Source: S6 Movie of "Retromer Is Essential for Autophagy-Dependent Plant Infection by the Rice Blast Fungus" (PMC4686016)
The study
The authors delete genes for retromer, a complex that sorts and recycles proteins from endosomes, and tag its core component MoVps35 with GFP. They examine the fungus as its spores (conidia) germinate and form appressoria, the cells used to enter the plant, and test what retromer does in development, autophagy and infection.

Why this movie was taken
It is the solvent control for two companion movies in which cells were given MBC (a microtubule inhibitor) or latrunculin A (an actin inhibitor). The fungus was grown on hydrophobic plastic coverslips and treated at the hooking stage, an early step of appressorium development, for 30 min; the stated control is 0.1% DMSO. Green is MoVps35-GFP, expressed from its own promoter in the MoVPS35 deletion strain. Single panel, spinning-disk confocal, 100x objective. The printed clock runs from 0.00 to 9.90 s, with about 67 distinct frames (roughly 0.15 s apart). Scale bar 10 µm.

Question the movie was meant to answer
Where is the MoVps35-GFP signal in solvent-treated cells, and what, if anything, does it do over about 10 s?

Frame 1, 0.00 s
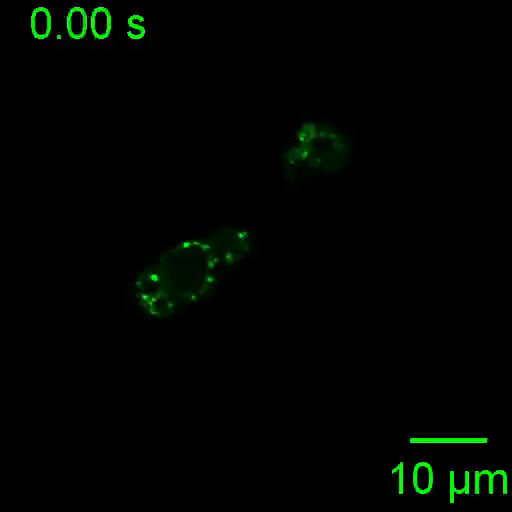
MoVps35-GFP marks the core subunit of retromer, a coat on endosomal membranes that, in yeast, sorts receptors such as Vps10 into tubules and returns them to the Golgi before they reach the vacuole [PMC8504969]. Here the tagged protein is the cell's only MoVps35, so bright spots should report where retromer is concentrated on membranes, and the dim haze its cytosolic pool.

The elongated body, nearly 20 µm long, is probably the conidium; the smaller one, about 8 µm across, may be the swelling germ-tube tip or young appressorium, with the connecting tube out of focus, though no outline or membrane marker confirms this.

In this solvent-treated fungus, retromer is already assembled on many compartments: the conidium holds discrete puncta, several strung around a large, dim, rounded interior about 6 µm wide. That interior is probably a vacuole. In other work on this fungus, the Rab7 homologue MoYpt7 recruits MoVps35 to late endosomes, and most MoVps35 puncta line MoYpt7-marked vacuoles and endosomes [PMC7814966], so retromer here probably sits on endosomes at the vacuole rim. The smaller body has its own dark space; its few puncta, haze and the thin arc on the vacuole rim may be separate puncta blurred by compression of the opening frame.

In other filamentous fungi, motors carry early endosomes along microtubules, while actin supports endocytic uptake [PMC4148197]. This control sets the baseline for both inhibitors; a single frame cannot show whether the puncta move.

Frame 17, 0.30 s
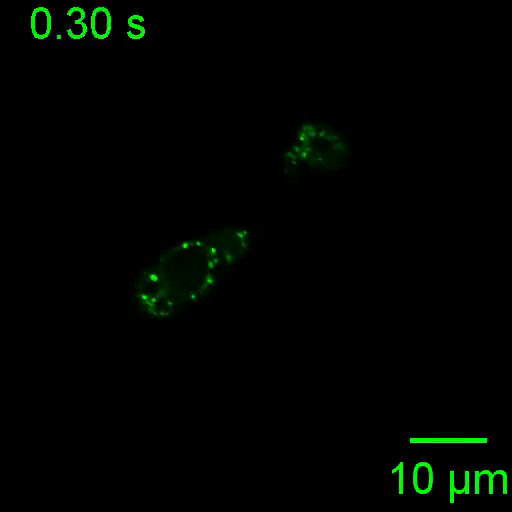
Most retromer-coated compartments in the conidium are holding position, while one makes a quick move and stops. The bright punctum near the rounded end and several around the large dim interior stay put over 0.3 s, as expected if they are tethered or pressed against a vacuole. Along that rim, the spot at the end of the thin arc shifts toward the narrow end in two steps, at 0.15 and 0.30 s, covering about 1.3 µm. That is roughly 4 µm/s, faster than the 1.7 µm/s averaged in Aspergillus by long-running peroxisomes [PMC9882315], many of which ride early endosomes, so a brief motor burst, a pull on the vacuole surface or a second endosome drifting into focus could each explain it.

The arc now reads as separate puncta, which favours endosomes lying against the rim over a continuous MoVps35 coat on it.

The smaller body proves to hold many puncta, crowded on the side facing the conidium. They were probably there from the start, since the opening frames are blurred by compression and new retromer assembly everywhere within a fraction of a second is unlikely.

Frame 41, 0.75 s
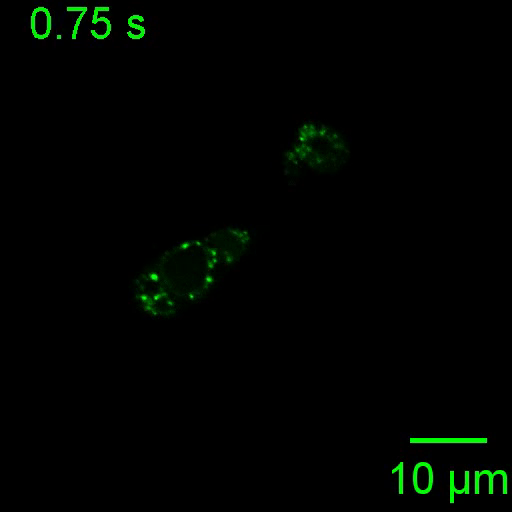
Retromer-coated compartments in the conidium now show two behaviours: those on the rim of the large dim interior stay nearly fixed, while those at the rounded end rearrange. Around a smaller dark space there, probably another vacuole, scattered puncta line up into a short beaded row by 0.60 s, then resolve into a brighter, slightly elongated spot beside dimmer ones at 0.75 s. Small endosomes shuffling along the vacuole surface, or a retromer-coated tubule briefly in focus, would both fit; fusion cannot be told from crowding at this resolution. At the narrow end, a tight cluster spreads into a row of faint puncta along the cell edge.

The punctum I suspected of a fast run has barely moved since 0.30 s, which weakens sustained motor transport: it either stopped or was a different endosome coming into focus.

The smaller body keeps its crowded puncta on the side facing the conidium, with only small local shifts. Retromer therefore stays on membranes while compartments mostly jostle over short distances.

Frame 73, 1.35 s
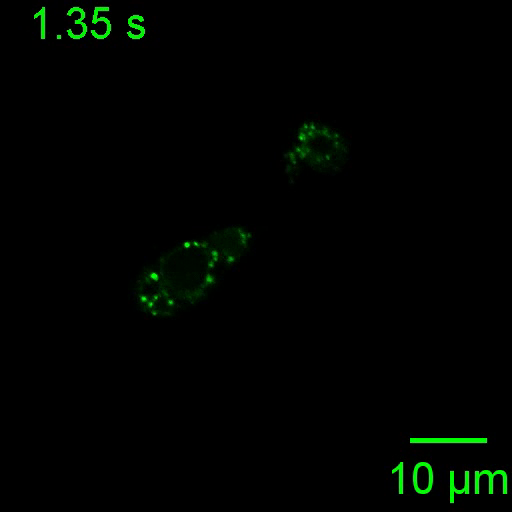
Retromer-coated compartments on the large vacuole-like interior are not all anchored. The bright punctum on its lower rim loses about two-thirds of its peak signal between 0.75 and 1.05 s and gives way to a faint band along the same stretch by 1.35 s, so my view that the rim puncta stay nearly fixed was too general. The endosome probably left the focal plane, leaving smaller or blurred carriers behind; MoVps35 coming off the membrane is also possible, but would have to be very fast. Its neighbours along the rim barely move, so tethering probably differs from one endosome to the next.

At the rounded end, the elongated spot separates into beads by 0.90 s, then into scattered puncta around the small dark space. This fits a cluster of small endosomes better than a stable tubule, though fission of a tubule would look similar. The two brightest puncta beside them hold still.

The smaller body keeps its crowding toward the conidium, with only short local shifts and no clear long-distance run.

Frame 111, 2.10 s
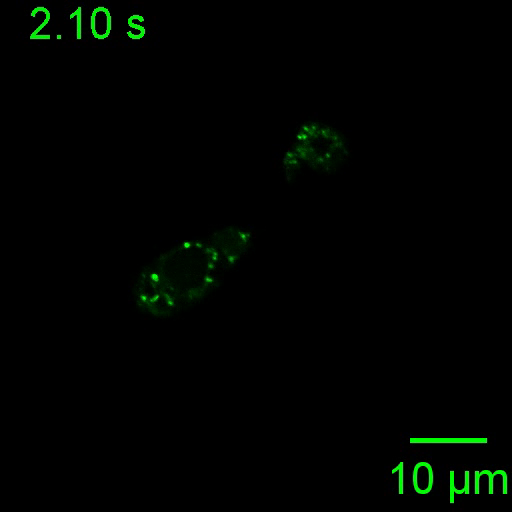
Retromer-coated endosomes at the conidium's rounded end keep regrouping within the same small area, while brighter ones nearby stay parked. Several beads around the small dark space shift until they lie close together at 1.95 s. By 2.10 s they form a curved arc and an oblique streak, each about 1-1.5 µm long. These could be brief retromer-coated tubules, touching endosomes or spots blurred by movement during exposure. The return of elongated forms means I leaned too firmly toward a simple cluster.

*M. oryzae* conidia normally have three cells, so the rounded end, large interior and hazy narrow end may be separate cells. Septa could then help keep these movements local, though none is marked here.

Around the large interior, most rim puncta hold position. The lower-rim band becomes patchy, without its bright punctum returning. At the narrow tip, small puncta gather into one brighter spot. The smaller body's puncta change spacing and stay crowded toward the conidium, still with no clear long run.

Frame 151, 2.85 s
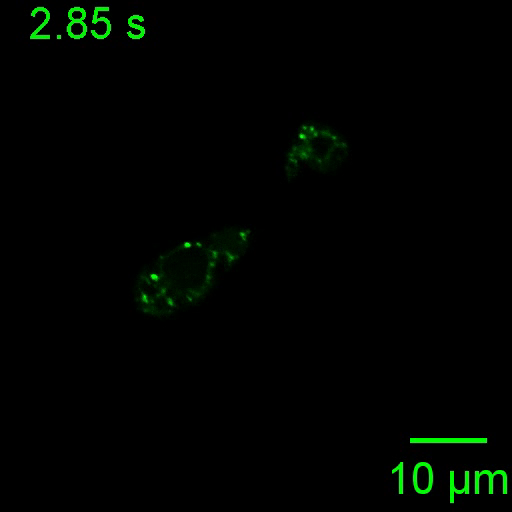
A retromer-coated endosome at the conidium's rounded end makes a short directed run and then pauses. The curved arc breaks into beads by 2.25 s, and the brightest advances toward the large interior, ending about 1.1 µm from its 2.10 s position by 2.55 s. That is roughly 2.5-3 µm/s, somewhat faster than the 1.7 µm/s averaged in Aspergillus by long-running peroxisomes [PMC9882315], many of which ride endosomes, so a motor could contribute and a pull on the vacuole surface would also fit. It then holds still to 2.85 s at half or less of its earlier brightness, probably because it sits partly out of focus. The loss of the arc argues against a stable tubule.

On the rim facing the narrow end, a bright punctum stretches along the rim at 2.40 s, then gives way to faint beads, while more puncta appear on the lower rim. Splitting, sliding or a shift out of focus are all possible. Two bright endosomes stay parked, so the fungus keeps mobile and anchored pools side by side.

In the smaller body, a punctum beside the dark space holds until 2.55 s, then fades; the others still outline that space, probably a vacuole.

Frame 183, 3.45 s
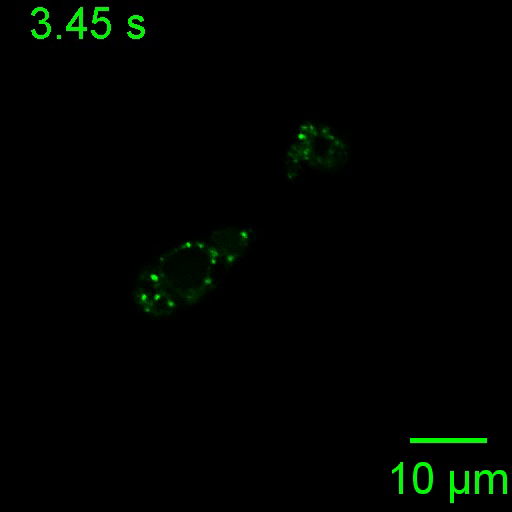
A retromer-coated endosome at the conidium's rounded end reverses direction. The dim spot that had paused near the large interior stays put until 3.15 s, then sets off back toward the cell edge, covering about 1.1 µm by 3.45 s and doubling in brightness. This is roughly 3.7 µm/s, nearly along the line of its earlier run. Reversal along one line would fit opposing motors on a microtubule, though a nudge from the vacuole surface could also move it. A return into focus explains the brightening better than new MoVps35 binding.

The parked punctum on the upper rim keeps its place and dims only slightly as small beads line up beside it along the rim, most clearly at 3.30 s. It may be shedding retromer-coated carriers, although separate endosomes could have come into focus. On the side facing the narrow end, one rim punctum brightens and stays, whereas the streak on the lower rim fades into haze.

In the narrow end, a paired spot and a branched one become single round puncta, by fusion, tubule retraction or overlap. The smaller body's tapered extension, perhaps the germ-tube neck, gains a faint punctum; its crowding persists.

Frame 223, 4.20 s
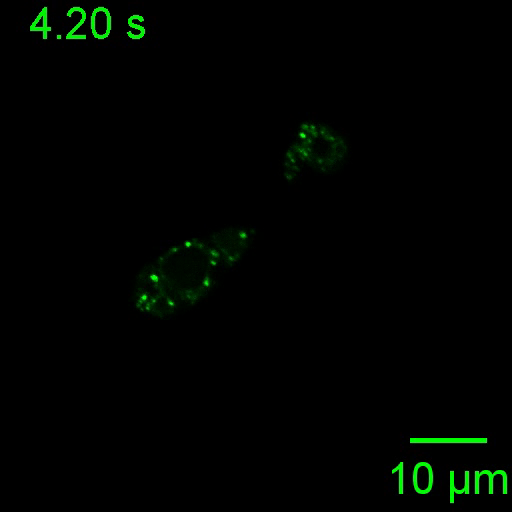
The same retromer-coated endosome at the conidium's rounded end continues its return without pausing, then disperses. It is about 0.9 µm farther toward the cell edge at 3.60 s and reaches its lower neighbour as a streak at 3.75 s. From its starting point near the large interior, the unbroken run spans about 2.9 µm in 0.60 s, the clearest transport so far. Close to 5 µm/s exceeds the 1.7 µm/s averaged in Aspergillus by long-running peroxisomes [PMC9882315], many of which ride early endosomes, so tubule extension or a push from the vacuole may contribute. The streak then breaks into small beads, clustered beside the parked edge punctum by 4.20 s. Contact followed by splitting fits better than lasting fusion.

In the narrow end, one of the puncta that had rounded up separates into faint beads, which weakens fusion as the reason for its rounding. On the upper rim, the parked punctum is briefly joined to its neighbour at 3.75 s; the neighbour then fades and a bead appears on the other side. The anchored pool otherwise holds.

In the smaller body, more puncta become distinct in the tapered extension, by arrival or better focus.

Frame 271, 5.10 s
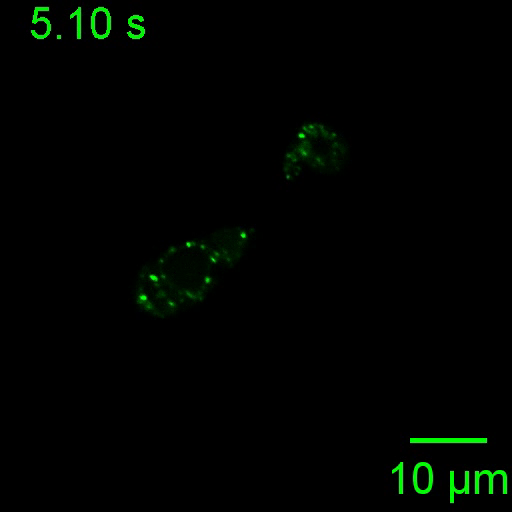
Retromer's anchored pool persists while smaller carriers regroup around it, and no endosome makes a clear long run. At the conidium's rounded end, the beads left by the last hop crowd against the parked edge punctum and form one larger spot at 4.65 s. By 4.80 s that punctum stands apart again with a dimmer neighbour, which blurs into haze by 5.10 s. This repeats contact without lasting fusion, although some beads could have merged with it or left focus.

On the large vacuole-like interior, small beads line up beside the parked upper-rim punctum from 4.35 s, but the punctum does not steadily dim. That weakens my suggestion that it sheds carriers; endosomes sliding along the rim or entering focus fit as well. The lower-rim haze resolves into beads, then a short streak by 5.10 s.

In the narrow end, the tip punctum holds while a fainter one near the large interior disappears. The smaller body likewise keeps one bright punctum fixed amid shifting fainter ones, so it too has a stable pool.

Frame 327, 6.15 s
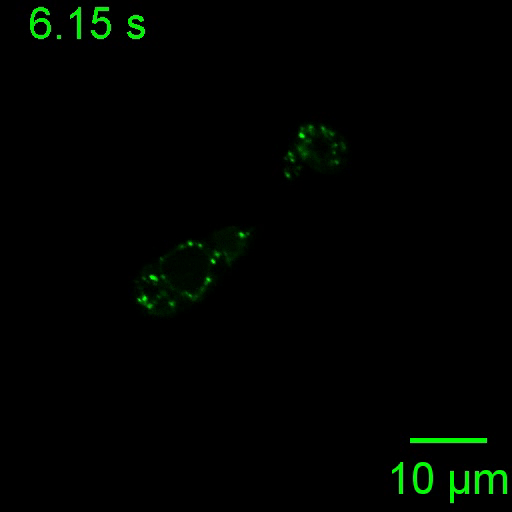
Small retromer-coated endosomes come and go around an anchored spot at the conidium's rounded end. The parked edge punctum elongates at 5.40 s, compacts by 5.55 s, and has separate beads beside it between 6.00 and 6.15 s, while its own core stays bright and in place. I had treated it as one fixed endosome; a docking site holding a core endosome and passing neighbours now seems likelier, although a tubulating endosome could look similar. The other parked punctum in this cell stays whole, as does the bright one in the smaller body.

On the upper rim of the large interior, the parked punctum creeps about 0.4 µm toward the narrow end from 5.70 s, too gradually for one endosome replacing another. From 6.00 s, a thin faint line joins puncta along the lower rim, so some MoVps35 may lie on the vacuole membrane itself, or small endosomes may line it too closely to resolve. This softens my case against a continuous coat. Puncta also become distinct on the far side of the smaller body, perhaps through better focus.

In the narrow end, the tip punctum gains a close neighbour by 6.00 s. No endosome makes a clear long run here.

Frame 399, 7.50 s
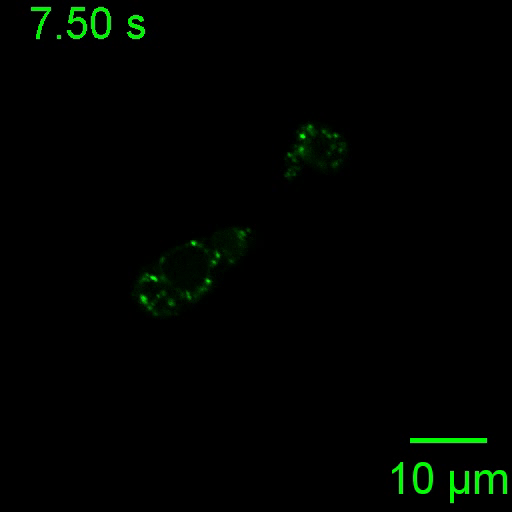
Retromer-coated endosomes disperse and regather at the same sites, so the anchoring seems to belong to the place more than to any one endosome. At the conidium's rounded end, the edge punctum's core itself becomes two-lobed at 6.60-6.75 s, draws together by 7.05 s and is one bright, slightly elongated spot at 7.50 s, as a cluster of small endosomes would be. Toward the narrow end, the paired rim puncta give way to a short chain of beads at 6.60-6.75 s, then regroup in nearly the same place by 7.05 s. Docking at membrane contacts or trapping between vacuole and cell edge could both do this.

The upper-rim punctum outlasts its neighbours, which fade, but it keeps creeping along the rim, another 0.4 µm by 7.35 s, at about 0.3 µm/s. Such slow, smooth sliding fits a loose tether or a shifting vacuole surface better than a motor run. The lower-rim line breaks into beads and short streaks, weakening the case for a MoVps35 coat there; the dim outline elsewhere could be thinly squeezed cytosol.

The narrow-end tip punctum, bright until 7.35 s, loosens into fainter spots by 7.50 s, as does the one ending the smaller body's tapered extension. The smaller body's brightest punctum stays put. Still no clear long run.

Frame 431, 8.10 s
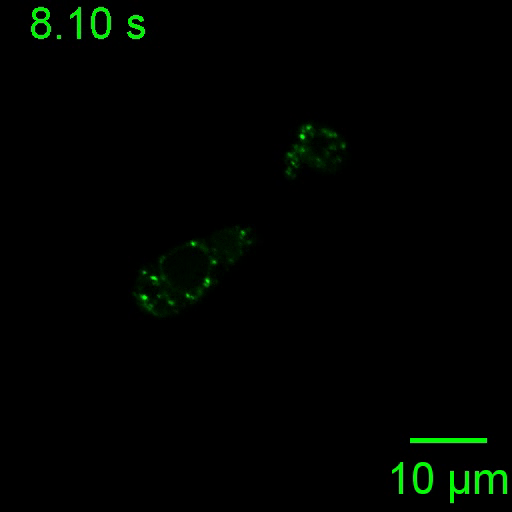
Retromer-coated endosomes keep regathering at fixed sites while one of the rim pair appears to slip away along the large vacuole-like interior. On the side facing the narrow end, the upper punctum of the pair shifts toward the parked upper-rim punctum at 7.80 s and is only a faint streak between them by 7.95 s. Its partner stays alone. If this is one endosome, it covered more than 1 µm at roughly 4-5 µm/s, fast for steady motor transport. A faint band already lay there, so loss of focus fits too.

At the rounded end, the edge cluster compacts into one round spot by 7.80 s and holds. The loosened tip spots in the narrow end likewise become a single punctum near the same place, which strengthens anchoring by site, although overlap could mimic regathering.

In the smaller body, a punctum near the tapered extension blurs into haze, then returns dimmer by 8.10 s. Movement through focus explains this better than MoVps35 leaving and rebinding the membrane.

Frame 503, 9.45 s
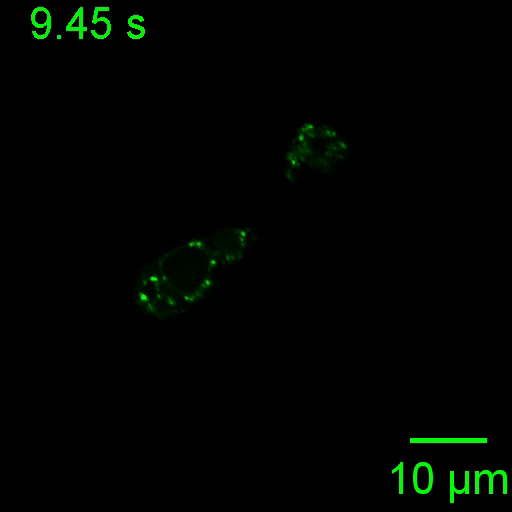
A retromer-coated endosome appears beside a long-lived site on the large vacuole-like interior and closes on it. On the upper rim, the parked punctum stretches at 8.25 s and has only a faint neighbour on its rounded-end side from 8.40 to 9.00 s. At 9.30 s a bright punctum appears about 1.6 µm away on the opposite, narrow-end side, and by 9.45 s it lies about 0.9 µm from the parked one, forming a side-by-side pair. An arrival from outside fits better than fission of the parked endosome, since the newcomer was first seen well apart, although it may have risen into focus. If it is one endosome, it moved about 0.8 µm in 0.15 s, too short a sample to name a motor.

The lower-rim puncta join into a streak at 8.55 s and separate again by 8.70-9.00 s, which again favours crowded endosomes over a continuous coat. At the rounded end, the edge cluster persists while a spot below it brightens around 9.00 s, then fades.

In the smaller body, the long-lived bright punctum drops to about half its brightness at 9.30 s and partly recovers by 9.45 s without leaving its place, so a shift in focus explains this better than loss of MoVps35. Nearly 10 s into this control, retromer remains on membranes, with local rearrangements.

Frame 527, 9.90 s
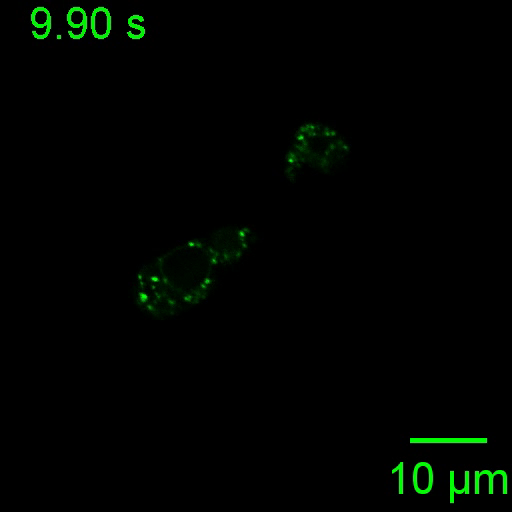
Retromer-coated endosomes end this control as they began, held at a few long-lived sites while smaller ones reshuffle around them. On the upper rim of the large vacuole-like interior, the newcomer of the side-by-side pair fades from 9.60 s and is faint by 9.90 s, while the parked punctum stays bright. Brief docking or passage through focus explains this better than fission. On the lower rim, the streaky signal resolves into separate beads by 9.90 s, again suggesting crowded endosomes. At the rounded end, small puncta appear along the cell edge from 9.75 s, and the edge cluster becomes lobed without leaving its place.

In the smaller body, the long-lived bright punctum goes on recovering in place, and one near the tapered extension dims slightly, then is bright again by 9.90 s, probably through focus.

Over about 10 s, MoVps35 stays mostly punctate. Most movement is local, and the longest run I could follow, the return at the rounded end, spans about 3 µm and stays within that end. Whether microtubules or actin drive such runs or hold the sites needs the inhibitor movies.

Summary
Retromer works as a coat on endosomes; in yeast it returns sorting receptors to the Golgi before they reach the vacuole [PMC8504969]. In this solvent-treated fungus, MoVps35-GFP already sits on many puncta at 0.00 s. In the probable conidium they line a large, dim, vacuole-like interior and crowd the rounded end; the smaller body, perhaps the young appressorium, holds many finer ones, clear once the compressed opening frames sharpen (1.35 s).

Two behaviours then run side by side. Two bright sites at the rounded end and one in the smaller body hold within about half a micrometre to 9.90 s, although their signal changes. The upper-rim punctum creeps about 0.8 µm along the rim between 5.70 and 7.35 s. Smaller puncta move fast over short paths: 1.3 µm along the rim by 0.30 s, and at the rounded end about 1.1 µm toward the large interior (2.10-2.55 s), a pause, then an unbroken 2.9 µm return to the cell edge (3.15-3.75 s). Docking and release of endosomes probably explain this, but movement through focus contributes.

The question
The movie answers this partly. It shows clearly that MoVps35-GFP is mostly punctate over a faint diffuse signal, with many puncta along the vacuole-like rim and at cell edges (0.00, 1.35 and 9.90 s). Over 10 s the pattern persists while individual puncta shift, brighten, fade and regroup (compare 1.35, 4.20, 7.50 and 9.90 s). The longest run I could follow is about 3 µm. Without endosome or vacuole markers, the compartments' identities are inferred, and one focal plane cannot separate departure from defocus. Other work supports the inference: in this fungus most MoVps35 puncta line vacuoles and endosomes marked by the Rab7 homologue MoYpt7 [PMC7814966]. The control alone cannot show whether microtubules or actin matter, nor whether DMSO has an effect. The companion MBC and latrunculin movies, one fungus each, also keep puncta that rearrange, so these single recordings do not settle it.

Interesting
First, some bright sites outlast the endosomes around them: at the rounded-end edge site, beads separate from a bright core at 6.00-6.15 s, the core becomes two-lobed at 6.60-6.75 s, and it is one spot by 7.50 s. It could be an endosome docking site on the vacuole. In Ustilago, Rab7 compartments are mainly static [PMC5415202], which would fit. I am moderately sure the site persists, unsure of docking. A vacuole dye, a Rab7 marker and photoconversion of single puncta in fast z-stacks would test it.

Second, one endosome seems to shuttle nearly along one line, out and back (2.10-3.75 s), at about 2.5 and 5 µm/s. Long-running peroxisomes in Aspergillus, many riding early endosomes, average 1.7 µm/s [PMC9882315], so motors alone may not suffice; tubule extension or vacuole movement could add. I am fairly confident of the path, less of its cause. Faster imaging with a vacuole marker, in kinesin-3 and dynein mutants, would help.

Third, a thin, dim outline follows the large interior at 7.50 and 9.90 s. Toward the cell edge it is no brighter than the cytosolic haze, so squeezed cytosol suffices; facing the rounded end it is brighter than the cytoplasm beside it, so sparse MoVps35 on the vacuole membrane or crowded endosomes remain possible. Confidence is low; comparing MoVps35-GFP with free GFP alongside a vacuole-membrane marker would decide.

